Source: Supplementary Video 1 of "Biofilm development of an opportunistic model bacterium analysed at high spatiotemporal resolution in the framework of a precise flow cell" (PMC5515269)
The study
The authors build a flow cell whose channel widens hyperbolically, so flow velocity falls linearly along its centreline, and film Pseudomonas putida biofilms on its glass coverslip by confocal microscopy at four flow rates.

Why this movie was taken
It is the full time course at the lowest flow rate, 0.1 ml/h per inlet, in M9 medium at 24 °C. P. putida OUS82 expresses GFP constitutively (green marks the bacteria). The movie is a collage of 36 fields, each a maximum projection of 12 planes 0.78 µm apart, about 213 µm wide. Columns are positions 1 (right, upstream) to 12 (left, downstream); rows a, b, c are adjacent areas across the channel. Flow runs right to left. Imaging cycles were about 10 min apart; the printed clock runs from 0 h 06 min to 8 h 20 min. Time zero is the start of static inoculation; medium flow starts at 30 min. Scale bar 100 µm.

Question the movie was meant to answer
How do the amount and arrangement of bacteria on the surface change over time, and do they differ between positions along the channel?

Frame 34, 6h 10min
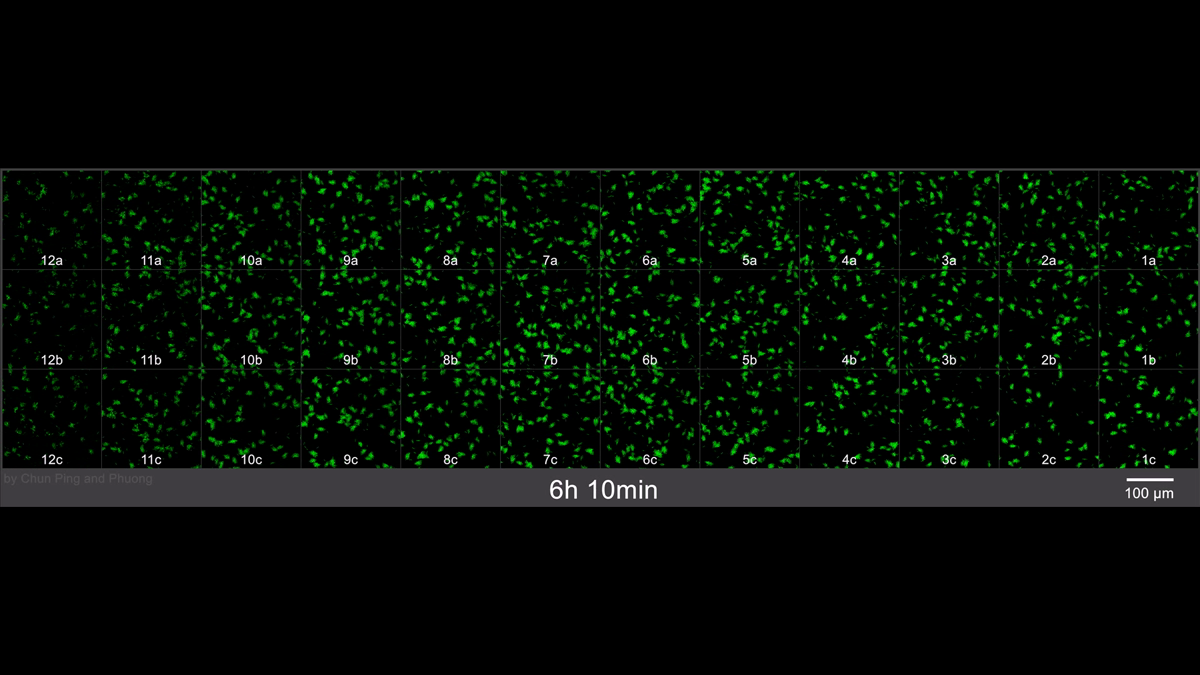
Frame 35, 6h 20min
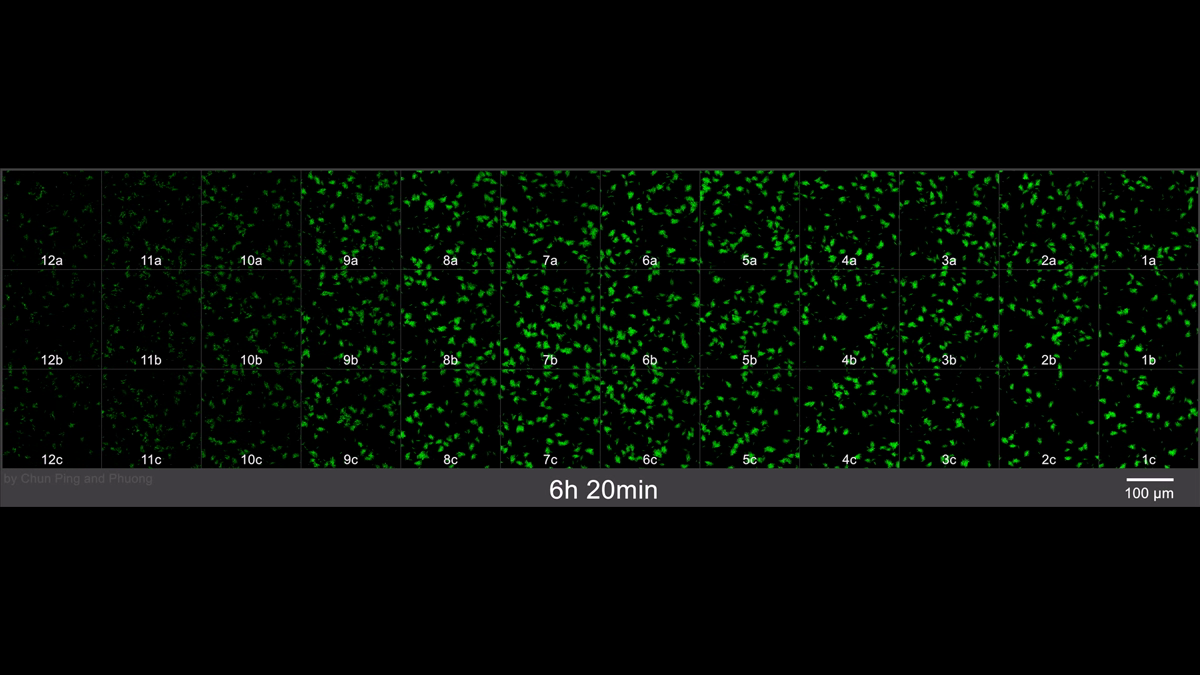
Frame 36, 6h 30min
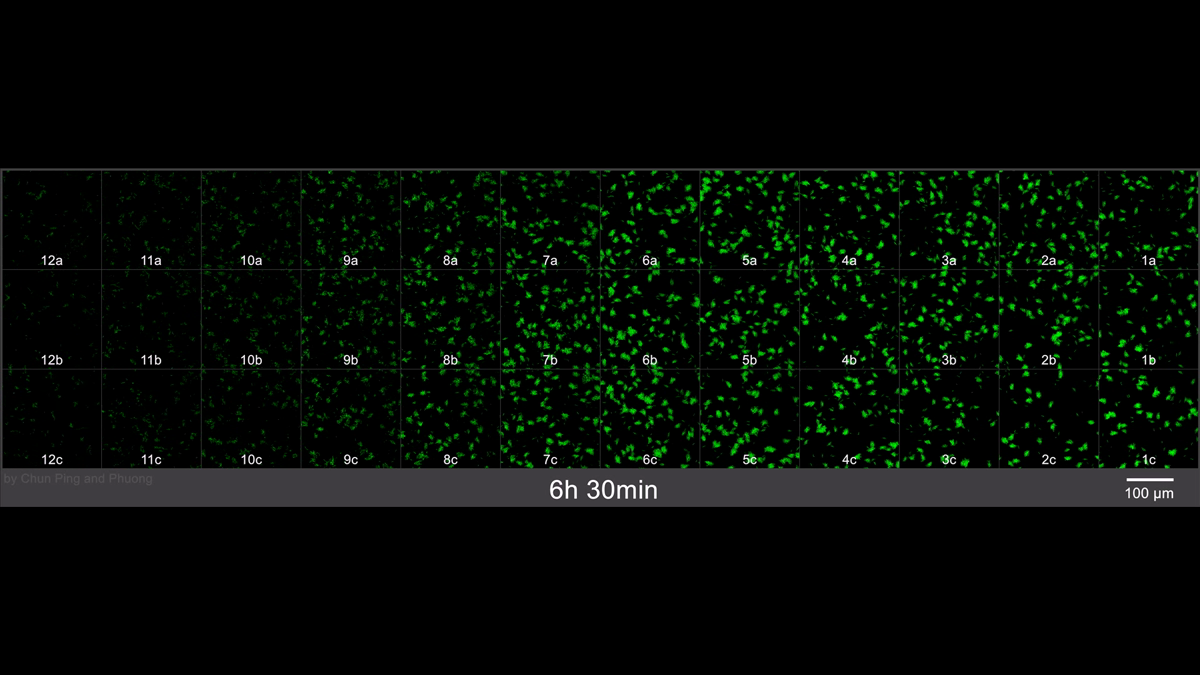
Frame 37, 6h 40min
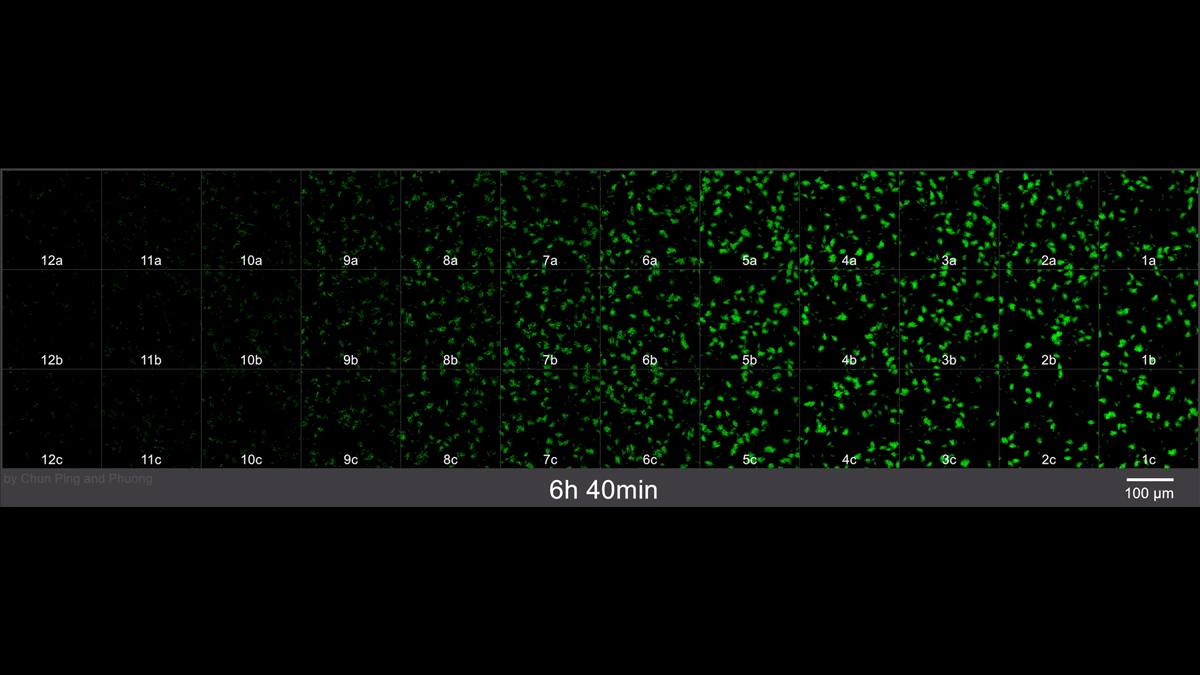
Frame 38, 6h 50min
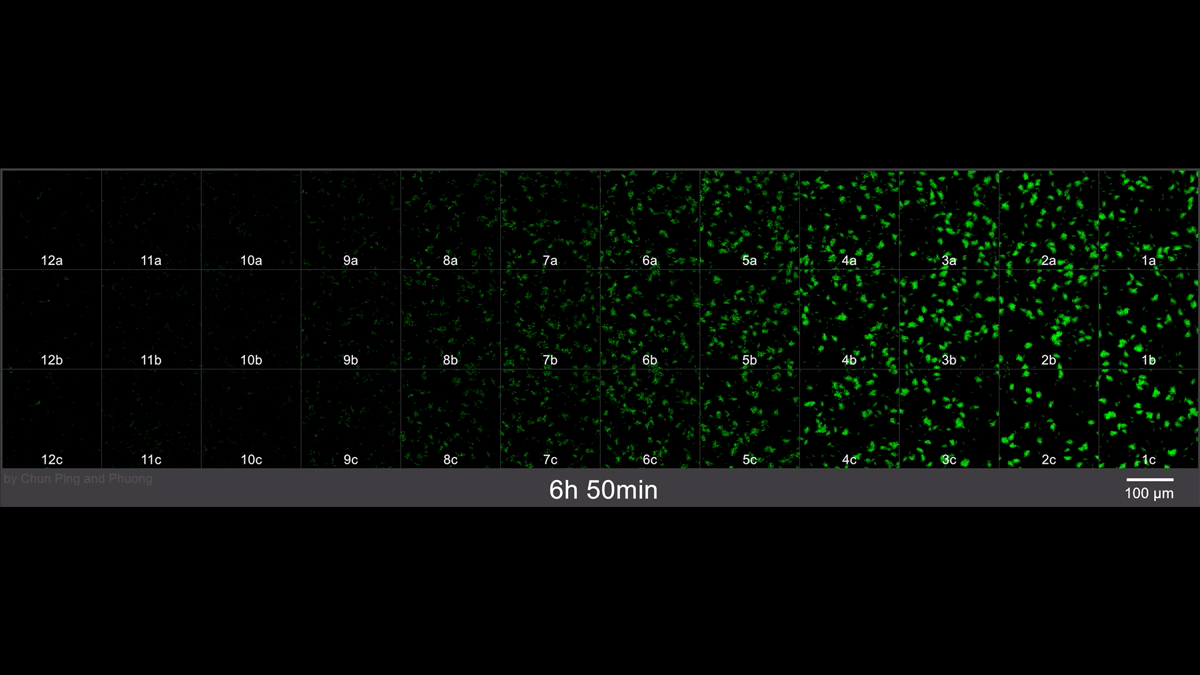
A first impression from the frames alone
The front may be too fast and too even for depletion by the imaged biomass alone. Seen: onset crosses twelve positions in about an hour at a fairly even pace, and earlier notes put upstream growth at a doubling of roughly an hour. Inference from simple bookkeeping: if a position starves when consumption upstream of it exceeds supply, and only biomass from position 1 onward counts, one doubling should move the front only about halfway to the inlet, and later steps should slow. A sweep within about one doubling needs unseen biomass before position 1 roughly comparable to the imaged stretch, or a feedback such as a signal or a sharp shared clock. The summary's report that companion movies sweep faster after a delay also strains the simplest model, which ties sweep time to growth rate and geometry. Position spacing and widening width are not allowed for.

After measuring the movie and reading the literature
Upstream dispersal front needs biomass beyond the view
In this movie bacteria leave the glass in a wave that runs against the flow at a nearly steady 0.2 mm per minute; a simple upstream-loading model using only the imaged stretch would give a far slower wave, but unimaged bacteria in the inlet arms and feed tubes, if present, could make up the difference.

The front is real. In the slowest-flow movie all 12 positions peak and break up in order, position 12 first: 358 to 416 min, a 58 min sweep after correction for an inferred imaging order. On true distance it is nearly straight, 5.4 min per mm, with no resolved slowing near the inlet. The authors already plot this in Figs 5 and 6 and give 63 min in the text. A downstream-first peak appears in 3 of 3 other movies, clear in 2.

The first reader argued that this is too fast for depletion by the visible biomass. The arithmetic holds. The authors' biovolume doubles every 59-72 min up to each peak, so the front crosses in about 0.9 doubling. Counting only biomass after the inlet junction, the sweep should take about 440 min, even with widening and all walls included.

An ordinary resolution exists but is untested. Upstream surface about equal to that of the imaged stretch reproduces the sweep within about 2 min. Inlet arms supply a quarter of it and about 1 cm of tubing per side the rest. The Methods say the inoculum filled that tubing; nobody imaged it.

The reader's second worry, that faster sweeps after a delay strain the model, is only partly right. With diffusion across the channel included, faster flow does shorten the sweep: 51, 34, 24, 14 min against 58, 24, 25, 10. That is the best of five inlet lengths tried, so it shows plausibility only.

Several results speak against any biomass threshold, whether depletion or the authors' metabolites. Biomass at onset rises too little with flow: 1.1, 3.1, 6.8 times at position 12 against 4.1, 8.4, 12.9 predicted. Replicates with about half the attached clusters should start over an hour later at equal doubling, yet Table 1 gives 17, 6, -4 min. Run 2's own faster doubling absorbs this at 0.1 ml/h but not at 0.5 or 1.5. The sparser 0.1 run also swept more slowly. A straight line fits the front as well as the model. A reproducible source further upstream or a time-set trigger therefore remains open, close in likelihood.

Starvation is a known trigger of P. putida dispersal (PMC5741744), but starvation, oxygen loss and a signal are all unmeasured here. Decisive tests: image the tubing and inlets, keep them cell-free, vary inoculum at fixed flow, and measure oxygen at the outlet. What is new is bookkeeping on a published front, so interest is low.

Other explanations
1. Loading by imaged-stretch biomass alone: excluded within this exponential-growth model (443 min all walls, 471 bottom only, against 58). <2%.
2. Product or signal accumulation (authors' postulate, metabolites): same arithmetic, same need for upstream sources, same replicate failure; shares the 0.4.
3. Time- or medium-set trigger, or a shared source far upstream (tubing, syringe), with modest position dependence. FOR: position 12 onset repeats within 4-17 min in 3 of 3 replicated flow rates despite about twofold different attachment. AGAINST: ordered 58 min sweep at 0.1 ml/h and about 80 min in the sparser run. About 0.35.
4. Relayed wave moving upstream. FOR: a straight line fits best (1.5 min). AGAINST: needs an unknown relay against 0.03-0.1 mm/s flow. About 0.05.
5. Artefact (bleaching, gain, focus). AGAINST: position-ordered within single frames and in biovolume. About 0.03.
The rest, about 0.15, is unassigned.

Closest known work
Nearest: PMC5515269 (source, opened): same front, onset against distance, flow dependence, replicates. Left as new: only the front-speed bookkeeping and the size of the upstream biomass it would need.
PMC5741744 (passages opened): nutrient stress disperses P. putida biofilm through (p)ppGpp, BifA, LapG, LapA; no spatial front. It cites Gjermansen 2005 and 2010, not opened.
PMC7500354 (search abstract only): modelled advection dilutes quorum signals, so faster flow needs more biomass; no dispersal front.
PMC4511412 (abstract only): model of quorum-induced detachment.
PMC3419228, PMC8459498 (abstracts only): starvation dispersal in P. aeruginosa.
Seven searches found no other upstream-running dispersal front; titles and abstracts only.

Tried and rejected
Imaged-stretch biomass alone (7-fold too slow). Bottom-only, length-only and residence-time weightings all need a similar upstream term (0.7-1.4 times the imaged stretch) and fit within 1.5-3.5 min, so front shape does not identify the mechanism. Intensity as growth measure: distorted by gain steps (apparent 82-135 min), replaced by biovolume. Clear precursor slowing at position 12: hinted by intensity, at most mild in biovolume. An oxygen supply-demand budget was coded in a check but its printout was cut off, so it is not used; the low-diffusivity model was also only partly printed. First digitising of Video 10 failed on axis detection.

